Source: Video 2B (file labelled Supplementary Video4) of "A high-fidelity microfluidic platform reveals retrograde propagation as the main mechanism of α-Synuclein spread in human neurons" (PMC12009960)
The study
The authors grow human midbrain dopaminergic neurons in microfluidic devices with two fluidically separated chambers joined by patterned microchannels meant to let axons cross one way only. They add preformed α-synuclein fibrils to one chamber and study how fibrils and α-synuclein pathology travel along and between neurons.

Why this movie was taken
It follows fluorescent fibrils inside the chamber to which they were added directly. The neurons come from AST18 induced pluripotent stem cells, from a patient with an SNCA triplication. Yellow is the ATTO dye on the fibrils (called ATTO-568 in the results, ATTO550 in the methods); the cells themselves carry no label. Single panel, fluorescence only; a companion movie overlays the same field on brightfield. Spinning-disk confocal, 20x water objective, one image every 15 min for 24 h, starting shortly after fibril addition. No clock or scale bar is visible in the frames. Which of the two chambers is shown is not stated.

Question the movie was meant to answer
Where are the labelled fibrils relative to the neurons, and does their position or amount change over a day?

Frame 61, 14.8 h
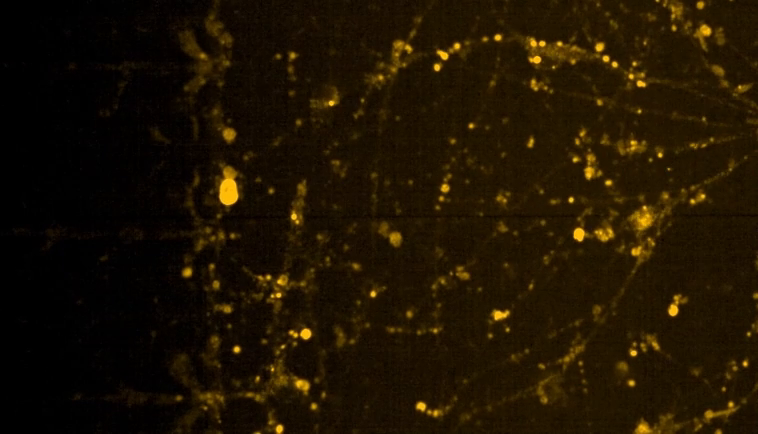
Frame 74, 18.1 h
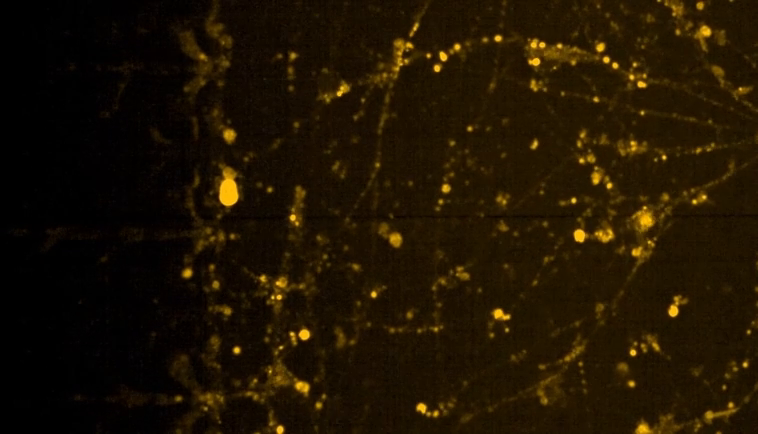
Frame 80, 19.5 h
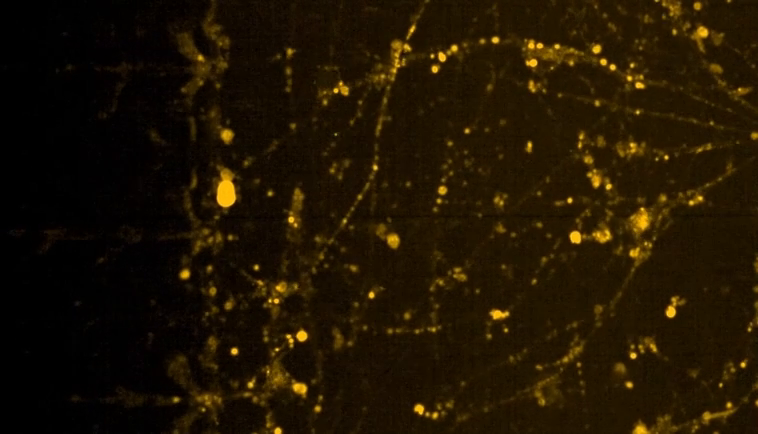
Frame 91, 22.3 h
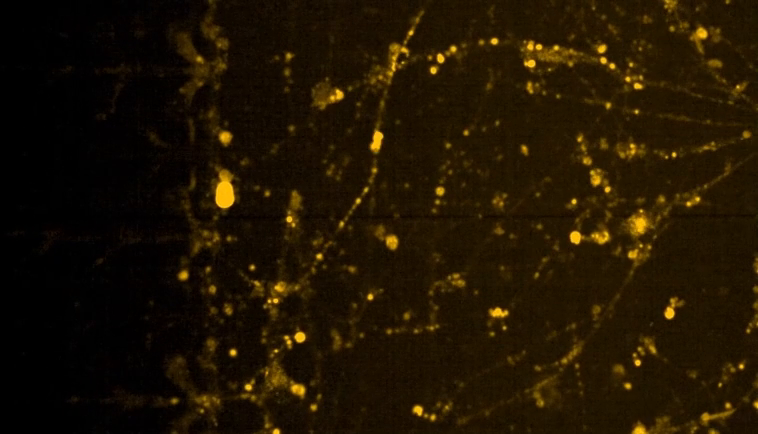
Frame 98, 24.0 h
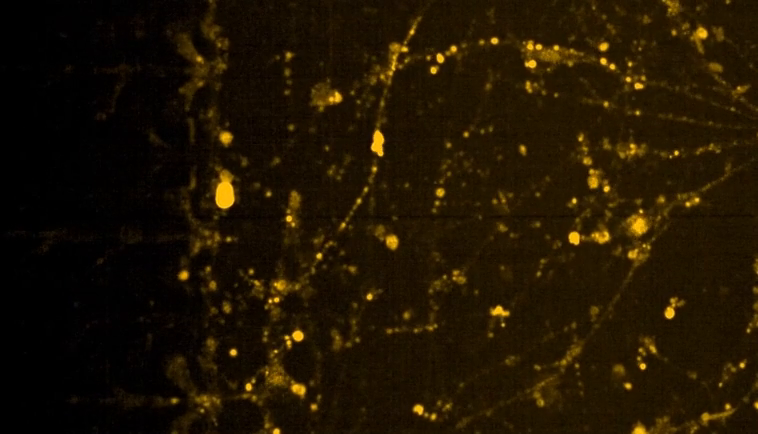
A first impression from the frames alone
A large fibril mass builds at one site after the process has stopped lengthening. Seen: a single bright spot at 21.0 h becomes an elongated, lobed, saturated mass by 22.3 h, grows to about 23.3 h and then changes shape, while the bead just below stays put. It starts about an hour after extension ceases and close to where the process leaves its older guide. Inference: cargo could be stalling at a branch or crossing point once growth stops; equally, a clump or dying fragment could have stuck there. Its lobes suggest several units.

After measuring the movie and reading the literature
Fibril clump builds on a neurite within hours
At one site on one nerve fibre in a dish, a small spot of labelled alpha-synuclein fibrils grows within about two hours into a large clump that the authors already mark in their figure, and the film cannot show whether the clump is inside the fibre or stuck to its outside.

The decisive test, whether the fibrils are inside or outside the neurite, cannot be run on these movies, and one measurement that bears on it came out against the interior reading. What is seen is solid but is one event: of 27 bright objects present at the end, only this one rose from nothing to more than 200 pixels within two hours. There is no independent repeat; the companion overlay is the same field and the two other movies contain no labelled fibrils.

At a site just above the bend, a punctum appears on the neurite at 21.0 h. Background-subtracted signal climbs from 7.5k to 60k units by 23.3 h and levels off, while the area above threshold goes from 0 to 245 pixels. Clipping makes the signal rise a lower bound. Edges are as sharp as in other saturated objects and the centre moves little; stable objects hardly change. A single large clump settling into focus would not do this, and brightfield shows no body there beforehand.

The mass starts on the neurite axis, but 15 minutes later its centre is 3.7 pixels to one side, with only a quarter of its pixels within two of the axis, and it stays lopsided. Its lobes shift, and neither neighbouring stretch of neurite loses signal. That suits fibril clumps sticking to the surface one after another. The on-axis start, elongation along the neurite and known moving puncta in seeded chambers suit internal cargo piling up. I put these at 44% and 46%: effectively undecided.

The first reader's context holds in part. The lower branch is newly grown, since brightfield is empty there before about 16 h while the older guide is clear. The end of growth is less certain: the tip seems settled at 20-20.5 h by eye, but distal signal still rises to about 21.3 h, mixed with a focus change. Any causal link between halted growth and build-up is untested.

The source paper has this event. A Fig. 2 open arrow points at or just below it at 24 h, and the Discussion, citing this video, describes puncta joined by more puncta on the same stretch, becoming stationary and wider than the neurite, attributed to transport within it. Supplementary Fig. 11 does not show the site. Swellings forming over hours are known in JIP3-deficient human neurons, and fibrils in lysosomal compartments of human neurons are known. Only the time course, the off-axis growth and a loose timing relation are added, so interest is low.

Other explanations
1) Successive extracellular fibril clumps or labelled debris sticking to the neurite surface, about 44%, nearly equal to the favoured reading. For: off-axis lobe at f87 and persistent one-sided bulge, shifting lobes, no loss from adjacent segments, and other bright objects in the field that arrive in one frame. Against: starts on axis and elongates along the neurite; no approaching object seen nearby in f80-91, though 15 min sampling could miss it.
2) One already bright clump drifting in, settling or rotating into focus, about 4%. Against: about 8- to 11-fold area growth over f86-93 with constant edge sharpness and a nearly fixed centre; no brightfield shadow before.
3) A cell fragment or small cell taking up fibrils on the neurite, about 5%. No body before f86; after that the overlay hides the site.
4) Gain, drift or registration artefact, about 1%: neighbours are stable.

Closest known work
PMC12009960 (opened; source, nearest): same object, arrowed, with an accumulation-and-swelling reading. Left as new: only the 2 h time course, its off-axis start and a loose timing relation to neurite growth.
PMC8748971 (opened passages): lysosome-filled axonal swellings in JIP3-knockout human neurons form and resolve over 3.77 +/- 1.71 h; similar timescale, but a mutant and a LAMP1 label, without fibrils.
PMC6372945 (opened passages): fibrils transported both ways in human iPSC cortical neurons and largely in LAMP1/2 compartments (80% at 21 days); no single-site build-up in the passages read.
PMC4789229 (opened passages): labelled fibrils transported in axons, in Rab7/Lamp1 compartments of somas; no local time course in the passages read.
PMC12758206 (opened passages): internalised fibrils reach lysosomes and persist in neurons; no axonal site followed in the passages read.
PMC12808593 (abstract only): live imaging of fibrils in neurons and microglia.

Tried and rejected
Whole-frame gain, focus or drift as cause: rejected. Redistribution from adjacent neurite: not seen. 'Lengthening' as mere labelling of an old neurite: rejected by brightfield with a positive control. Dating the end of extension: a first front tracker failed on existing puncta and an extended profile did not give a clean stop. First axis-offset script returned no usable values after f86; rerun with a fitted axis, where the result went against the interior reading and lowered it from 55% to 46%. Unmixing brightfield under the mass failed. A second build-up suspected at (604,46) is a neighbouring bead moving closer.

